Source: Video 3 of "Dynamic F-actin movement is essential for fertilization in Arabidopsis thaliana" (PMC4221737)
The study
The authors study how gamete nuclei are brought together in the flowering plant Arabidopsis thaliana, which lacks centrosomes. They image the cytoskeleton in the female gametes (egg cell and central cell) in dissected ovules, and compare wild type with genetic or drug perturbations.

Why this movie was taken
It is the wild-type reference for F-actin in the mature central cell. The ovule was dissected 2 days after emasculation, so it is unfertilized, and was kept in assay medium. The only marker is Lifeact-Venus (white), which labels F-actin and is expressed from the central cell-specific FWA promoter; neighbouring cells, the nucleus and the cell outline are not separately marked. Single panel, spinning disk confocal; the methods give 7-10 z-planes 1-1.5 µm apart, but whether this movie is a projection is not stated. Images every 30 s; the printed clock (min:s) runs from 00:00 to 15:00. There is no scale bar and the orientation is not labelled.

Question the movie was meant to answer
How is F-actin arranged in the mature wild-type central cell, and does it change or move over time, and if so where and in what way?

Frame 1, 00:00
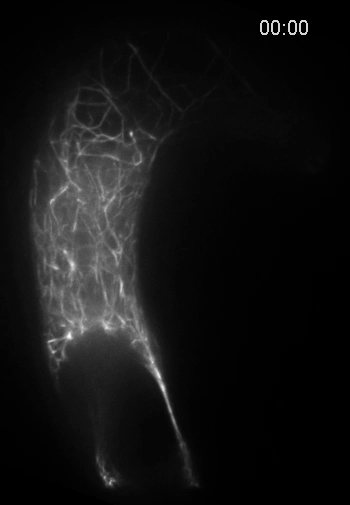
The central cell is the larger of the two female gametes. It is a long, curved, highly vacuolated cell whose nucleus usually lies near the egg apparatus (egg cell and synergids) in the mature ovule. At double fertilization one sperm nucleus must cross its cytoplasm to reach that nucleus. Many animal zygotes bring their nuclei together with centrosome-based microtubule asters, but flowering plants lack centrosomes, so F-actin is a candidate for the transport. Here Lifeact-Venus, driven by the FWA promoter, tests whether the unfertilized cell's actin is a static scaffold or already moving before any sperm arrives.

At this moment the cell holds an extensive F-actin meshwork. In its middle, fine filaments and thicker bundles run mostly lengthwise and are dense over a diffuse cytoplasmic signal. Toward the probable chalazal end, which bends away, the cables become sparse and form open loops, probably in thin cytoplasm around the vacuole. At the other end, actin borders a dark dome, most likely the unlabelled egg apparatus, and a thick bundle runs down one flank where central cell cytoplasm probably narrows beside it. The nucleus is unmarked; a faint rounded gap in the mesh near the dome may be its site. One frame cannot show movement.

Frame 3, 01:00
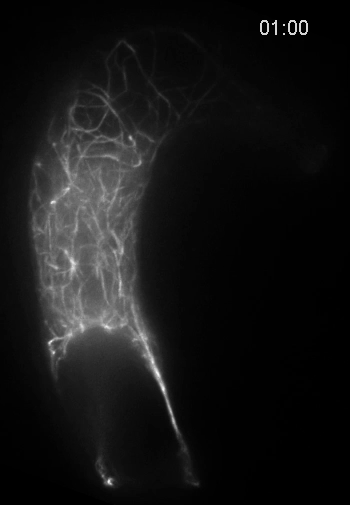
The unfertilized central cell is already remodelling its F-actin and has begun to shift it in one direction. Across the chalazal half, most traceable filaments move slightly toward the mid-cell within this minute, by about 4% of the length of the faint gap near the dome, while actin around that gap, the dome border and the thick flank bundle shows no such shift. The movement is therefore not whole-cell drift. Local rearrangements accompany it. Near the probable chalazal end, one thin filament leans over and meets the tip of a long cable, so that the two form a bent arch. In the mid-cell mesh, a short bundle along the inner flank becomes part of a longer lengthwise cable by 00:30, while the strand leading away from a bright kink on the opposite side fades. A bright focus in the mesh stays put as fine filaments around it become clearer, giving it a star-like look.

Filament growth, bundling, severing and myosin-driven sliding could all contribute, as in other plant cells, but 30 s sampling cannot separate them, and filaments shifting in depth could mimic some gains and losses.

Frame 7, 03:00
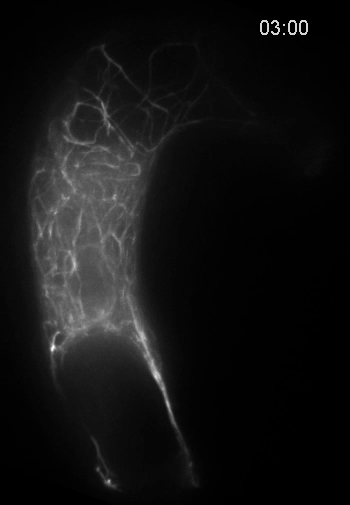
The central cell now moves its chalazal F-actin steadily toward the oval beside the dome. The cables of the open chalazal part, the crosswise filaments at the edge of the mesh and the bright kinked bundle all step the same way in every 30 s, the chalazal ones by about 15% of the oval's length over these two minutes. The movement is slower in the middle of the cell and absent around the oval and the dome border, so it is flow of actin within the cell, not tissue drift.

The network is remodelled as it moves. The star-like focus loses side arms and narrows to a short lengthwise bundle by 02:00, then partly opens into a small loop. The kinked bundle breaks up after 02:00, consistent with severing or unbundling, though a depth shift could contribute. In the chalazal part, the arch's apex slides toward the outer flank and one leg collapses, and near the inner curve a hooked filament curls into a hairpin as it is carried along, suggesting compression or pulling, possibly by myosin.

The oval, an area of smooth, diffuse signal capped by an arc, becomes clearer. This supports the earlier guess that the nucleus lies here, although a vacuole could also exclude filaments.

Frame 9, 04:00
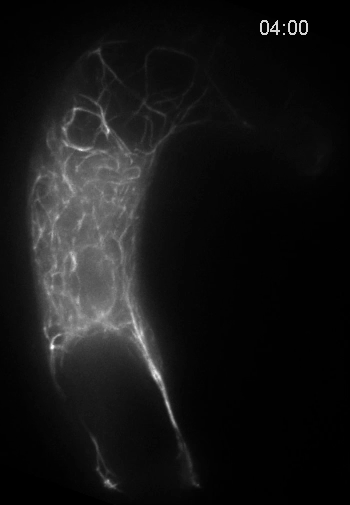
The central cell keeps carrying chalazal F-actin inward while it turns filaments over around an oval that stays in place. In this minute the cables and crosswise filaments of the chalazal half move toward the oval by a further 7% or so of its length, mid-cell filaments follow more slowly, and the dome border and flank bundle hold their positions. The nearly straight crosswise filaments bow into an arch as they travel while the adjacent hairpin persists, suggesting that they are bent by myosin pulling or by cytoplasmic flow.

Nearer the oval, filaments are lost. The lengthwise cable just chalazal to it develops gaps by 03:30 and is a short remnant by 04:00, and its straight neighbour also shortens. Loss from within the cable fits severing followed by disassembly, though filaments leaving the imaged depth could look similar. Filaments along the oval's inner-flank side become clearer, so its outline is now nearly continuous, and beside it the small loop closes back into a short bundle. This strengthens the case for a nucleus in a loose actin cage, but without a nuclear marker a vacuole remains possible.

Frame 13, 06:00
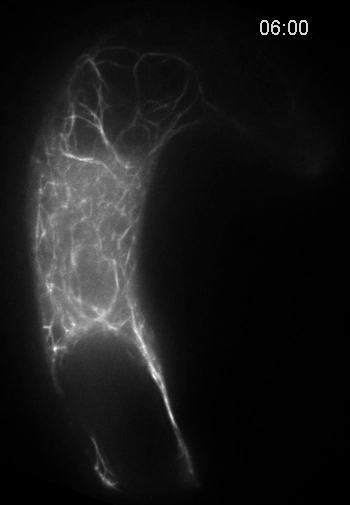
The central cell continues its inward transport of F-actin while consolidating some of it into longer cables. The chalazal network moves toward the oval by about 10% of the oval's length over these two minutes, and the dome border and thick flank bundle stay where they are. At the chalazal edge of the mesh, the bowed crosswise cable straightens and lines up with part of the neighbouring arch, forming one oblique cable that then moves inward as a unit. A kinked cable beside it also becomes continuous with strands running to the inner flank. Bundling, sliding and tension, perhaps from myosin, would fit. The hairpin and remaining crosswise filaments fade as they enter the denser mesh, probably through disassembly or movement out of the imaged depth.

Around the oval, where the flow stops, actin is rearranged in place. Along its inner-flank side, a faint filament becomes a distinct lengthwise bundle from about 04:30 and by 06:00 curves beneath the oval toward the dome border. Across the oval, the short bright bundle lengthens, then dims. The presumed cage is renewed piece by piece, although a vacuole is still not excluded.

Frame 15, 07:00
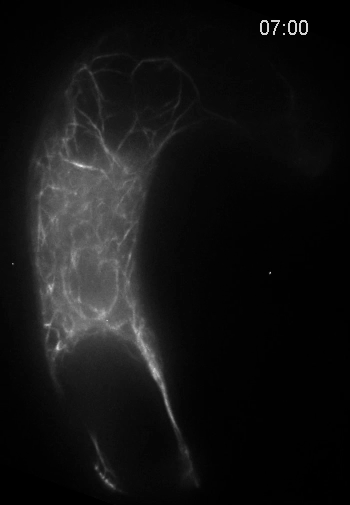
The central cell keeps drawing chalazal F-actin inward as it reshapes the filaments around the oval. The oblique cable, the kinked cable beside it and the arches farther out move together toward the oval by roughly 6% of its length in this minute, while the oval, dome border and thick flank bundle do not follow. A tissue shift would carry all of them, so this is movement of the actin network itself. Near the chalazal edge of the mesh, the kinked cable straightens as its side branch fades, and a rounded loop gives way to a straight oblique strand. Tension, perhaps from myosin, or replacement of filaments could do this.

The rearrangement around the oval is clearest on its outer-flank side. There, a diagonal strand crossing the oval's micropylar edge thins by 06:30 and is mostly fragments by 07:00, while nearby lengthwise filaments resolve into a smooth curve beneath the oval. With the inner-flank bundle, this makes a basket-like outline, consistent with filaments held against a nuclear surface, though a vacuole could look similar.

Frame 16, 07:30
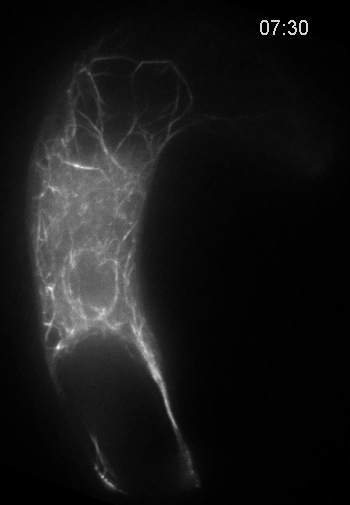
The central cell now encloses the oval in a more complete F-actin basket. The outer-flank filaments resolve into two nearly parallel curves, the inner-flank bundle strengthens and the chalazal cap becomes more distinct, while the last pieces of the diagonal strand inside mostly disappear. Filaments gathering on a nuclear surface would explain this, and the smooth interior with an almost closed rim makes a nucleus likelier, although a small focus change could sharpen the rim and a vacuole is not excluded.

On the outer flank, a compact focus opens into a hook continuous with a longer filament toward the dome, probably by bundling or sliding. In the chalazal part, the large rounded loop becomes angular with straighter sides, as if under tension, perhaps from myosin, and most of the network there takes another small step toward the oval. The oblique cable moves less than the loops farther out in these 30 s, and the oval and dome border do not move. The step continues the earlier inward flow and shows that its speed differs between structures.

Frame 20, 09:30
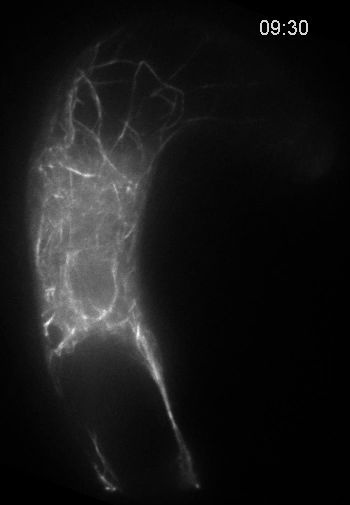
The central cell now keeps a firm F-actin cup around the micropylar side and flanks of the oval while its chalazal cap weakens. The cap thins after 08:00 while the two outer-flank curves merge into one rim, probably by bundling, so the complete basket was temporary. Chalazal to the oval, the fine mesh gives way to a few thin lengthwise filaments; by 09:30 one runs from near the bright crosswise bundle almost to the oval's outer-flank shoulder. Such filaments could serve as tracks or pulling lines, but this is a guess.

Inward flow continues at a slower pace than before, carrying the chalazal network toward the oval by about 8% of its length in two minutes. The crosswise bundle moves steadily inward, and in the open chalazal part the angular loop's inner-curve corner draws in faster while its top edge slopes down. The oval and dome border hold their positions. Movement that falls from the chalazal part to nothing at the oval points to pulling or filament turnover inside the cell, perhaps driven by myosin, and not to drift. On the outer flank, the hook loses its link to the filament beside the dome, so local turnover continues too.

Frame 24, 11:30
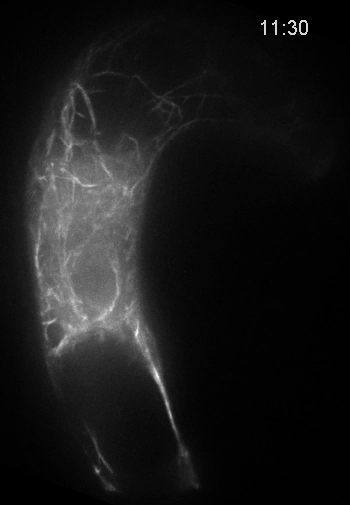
The central cell speeds up its inward flow of F-actin again, with chalazal structures closing in on an oval that stays put. Over these two minutes they move by about 13% of the oval's length. The crosswise bundle, the tall outer-flank arch and the broken loop's top edge shift the same way, and mid-cell filaments follow more slowly. The dome border and inner-curve cable barely move, so tissue drift or bending is an unlikely cause. Myosin pulling or actin turnover could drive this, but one marker cannot tell them apart.

The loop's long middle strand is largely lost by 10:00, leaving a short tent at the mesh edge, and its inner-curve side then breaks up into a branched cluster.

Around the oval, a thin arc faintly spans the chalazal side at 10:00. The outer-flank rim joins a long lengthwise filament by 10:30, while the inner-flank rim links to a short bundle until about 11:00, then loses it. By 11:30 an oblique strand runs from the outer shoulder across the chalazal side. The presumed nuclear basket thus connects transiently to the wider mesh, which could let inward-moving actin pull on, or deliver cargo to, this site.

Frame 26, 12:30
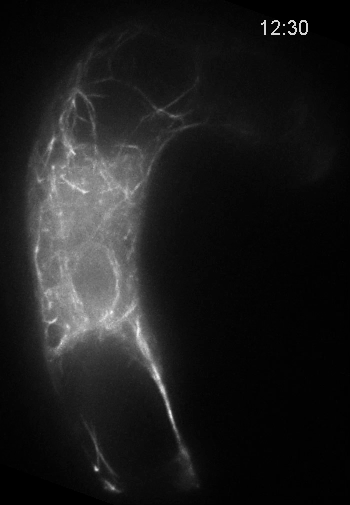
The central cell keeps drawing F-actin inward on the chalazal side. The tall arch's apex and the short tent at the mesh edge both move toward the oval, the tent flattening as it goes, while the oval and dome border hold their positions. This continues the flow of the earlier intervals at a similar rate, perhaps driven by myosin or actin turnover. The branched cluster also shifts inward and resolves by 12:30 into a few straight crossing filaments, probably through bundling or tension. The crosswise bundle, still advancing, loses its outer part and becomes a short, tilted rod, so turnover accompanies the movement.

Around the oval, the inner-flank rim extends chalazally and a very faint thin arc spans the cap, weaker than the cap of the earlier complete basket. The oblique strand loses its link to the outer shoulder but still runs from the inner-flank junction, now nearly reaching the cap. The presumed nuclear basket therefore changes its connections within minutes, but the arc is too faint to say that the cap has been rebuilt, and a small focus change could make it appear.

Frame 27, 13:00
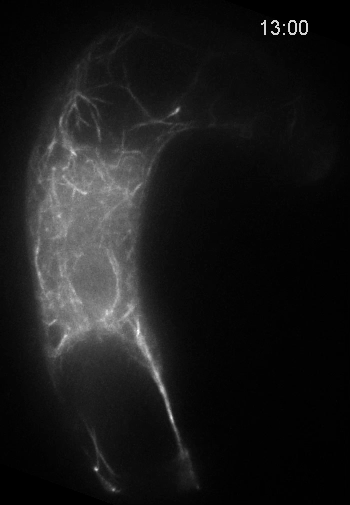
The central cell continues to move its chalazal F-actin inward and refolds it on the way. The flattened tent shifts toward the oval and joins a kinked filament, and the crossing point of the straight filaments makes a larger step the same way, about a seventh of the oval's length in 30 s. One long arm of that crossing is largely lost, leaving a short stub with a bright tip, perhaps through severing or collapse into a bundle. The tilted rod moves less but gains a side branch. Because the oval and dome border stay put, this remains actin movement within the cell, uneven between structures.

Around the oval, the thin arc over the chalazal cap becomes patchy and a short hook shows at the outer shoulder, while the inner-flank rim and micropylar cup persist. The cap is faint enough that small changes in depth could make it look open or closed, so its opening is not established. It still appears to be the weakest part of the basket. The oblique strand now bends toward the top of the inner rim, with a faint, gapped link.

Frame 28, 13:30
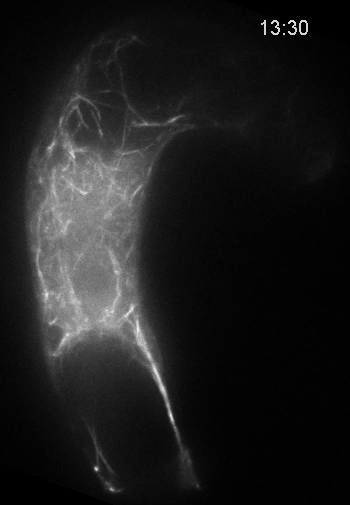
The central cell now disconnects its presumed nuclear basket from part of the chalazal mesh while bundling actin farther out. The oblique strand shortens to a stub ending well short of the oval and separates from the short bundle at the inner flank, leaving only faint traces toward the inner rim. Severing or disassembly would explain this, though filaments may also have left the imaged depth. The cap remains faint and patchy, while the inner rim becomes thinner and kinked and the outer-flank filaments form a clearer lengthwise bundle. A short rod also appears farther along the outer flank.

In the chalazal part, the bright-tipped stub drops onto the crossing filament to form one thicker bundle, consistent with zippering. A straight lengthwise strand now links this area to the flattened tent, a possible line for tension or transport. The open chalazal network still moves inward at about its usual rate, but the tilted rod and the mid-cell filaments hardly move, so the flow pauses nearest the oval while it continues farther out.

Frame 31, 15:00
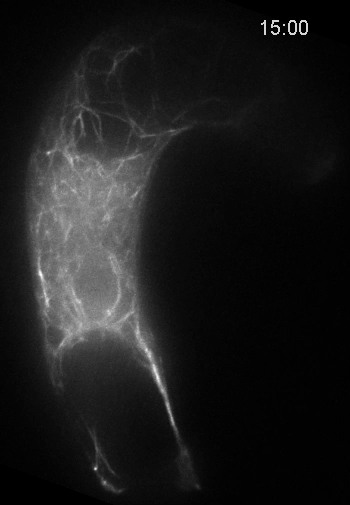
The central cell is still moving F-actin inward as the recording ends. In its chalazal half, the arch, the thick crossing bundle and a branched strand farther out all shift toward the oval, together by about 10% of its length in 90 s, while the oval and dome border hold their positions. The crossing bundle also closes onto the inner-curve cable by 14:00, consistent with zippering, and a thin strand linking it to the arch becomes clearer. The inward shift therefore operates on a connected network, which myosin or actin turnover could drive.

Nearer the oval, the tilted rod breaks up, and an oblique strand condenses to a focus by 14:30, then largely fades. Along the outer flank, a long filament becomes a shorter, brighter bundle beside the oval. The outer rim sharpens, but the cap only faintly strengthens at 14:00 before weakening again.

Across 15 minutes, this unfertilized cell's chalazal actin has moved inward in every interval, by most of an oval length in total, slowing to a stop at the oval. Such movement could later carry a sperm nucleus, but that is not tested here, and the oval's nuclear identity remains inferred.

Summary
The unfertilized central cell maintains a constantly remodelled F-actin network that spans its cytoplasm, forming loose cables in the chalazal part and a dense mesh nearer the egg apparatus. The chalazal half of this network flows toward an oval beside the egg apparatus, probably the nucleus, from the first minute to the last. The flow is present in every 30 s interval, runs at about 5-6% of the oval's length per minute in the chalazal part and adds up to most of an oval length by 15:00. It is about half as fast in the middle of the cell and stops around the oval. It slows between 07:30 and 09:30 and then recovers.

While they move, cables bend, break up, bundle and reappear within a minute or so. Filaments increasingly outline the oval and form an almost complete basket by 07:30; its chalazal cap then weakens and stays faint, while its micropylar cup persists. The oval, dome border and thick flank bundle stay in place, so the cell transports and renews actin within a stable layout. This marker does not show what drives the flow. In other work, inward F-actin movement in this cell depends on ROP8 and is impaired by the myosin inhibitor BDM, and the sperm nucleus moves with it (PMC6491811), but no sperm is present here.

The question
The movie answers the question clearly for the chalazal half. F-actin in the mature central cell is an extensive, dynamic meshwork, and it moves continuously toward the oval: more than 70% of traceable actin there shifts inward in every interval, whereas actin at the oval, dome border and thick flank bundle shows no net movement. The crosswise bundle travels about half an oval length between 05:00 and 14:00, and the tall outer-flank arch about three quarters between 04:00 and 15:00. Drift or bending of the ovule would not leave the oval and dome still. Companion movies from the study agree: the CA-ROP8 cell keeps a similar inward flow, while the DN-ROP8, BDM-treated and NEM-treated cells show much less movement. These are single cells, and the inhibitors are not specific to myosin. Limits remain. No inward flow is resolved on the micropylar side, the nuclear destination rests on an unmarked oval (07:30), speeds differ between structures, and without a scale bar the rate is only relative.

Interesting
1. The flow converges: it is fast chalazally, slower in the mid-cell and zero at the oval, yet filaments do not pile up there. Filaments probably disassemble or leave the imaged depth as they approach, and the mid-cell does become smoother and more diffuse by 12:30. Confidence is high for the speed gradient but low for the diffuse signal, because filament contrast also falls in the chalazal part and along the flank bundle and the background brightens, as bleaching and display rescaling would cause. Test: photoconvert actin chalazally and follow its fate in raw z-stacks.

2. The basket's micropylar cup is stable while its chalazal cap, on the side where flow arrives, weakens after 08:00 and is only a faint, changing arc afterwards (10:00, 12:30, 14:00). The cap may be where incoming actin is exchanged. Confidence is low to moderate, because the arc is close to the visibility limit and focus changes could mimic gaps. Test: image a nuclear-envelope marker with Lifeact in fast z-stacks.

3. At the far micropylar end beside the dome, a compact actin tuft at 00:00 becomes a forked strand by 04:00 and keeps changing shape, while the thick bundle on the opposite flank persists. Actin dynamics may therefore extend close to where sperm will arrive. The shape change is fairly certain, but its role is a guess. Test: label the egg cell and synergids, then follow this site through pollen tube arrival.

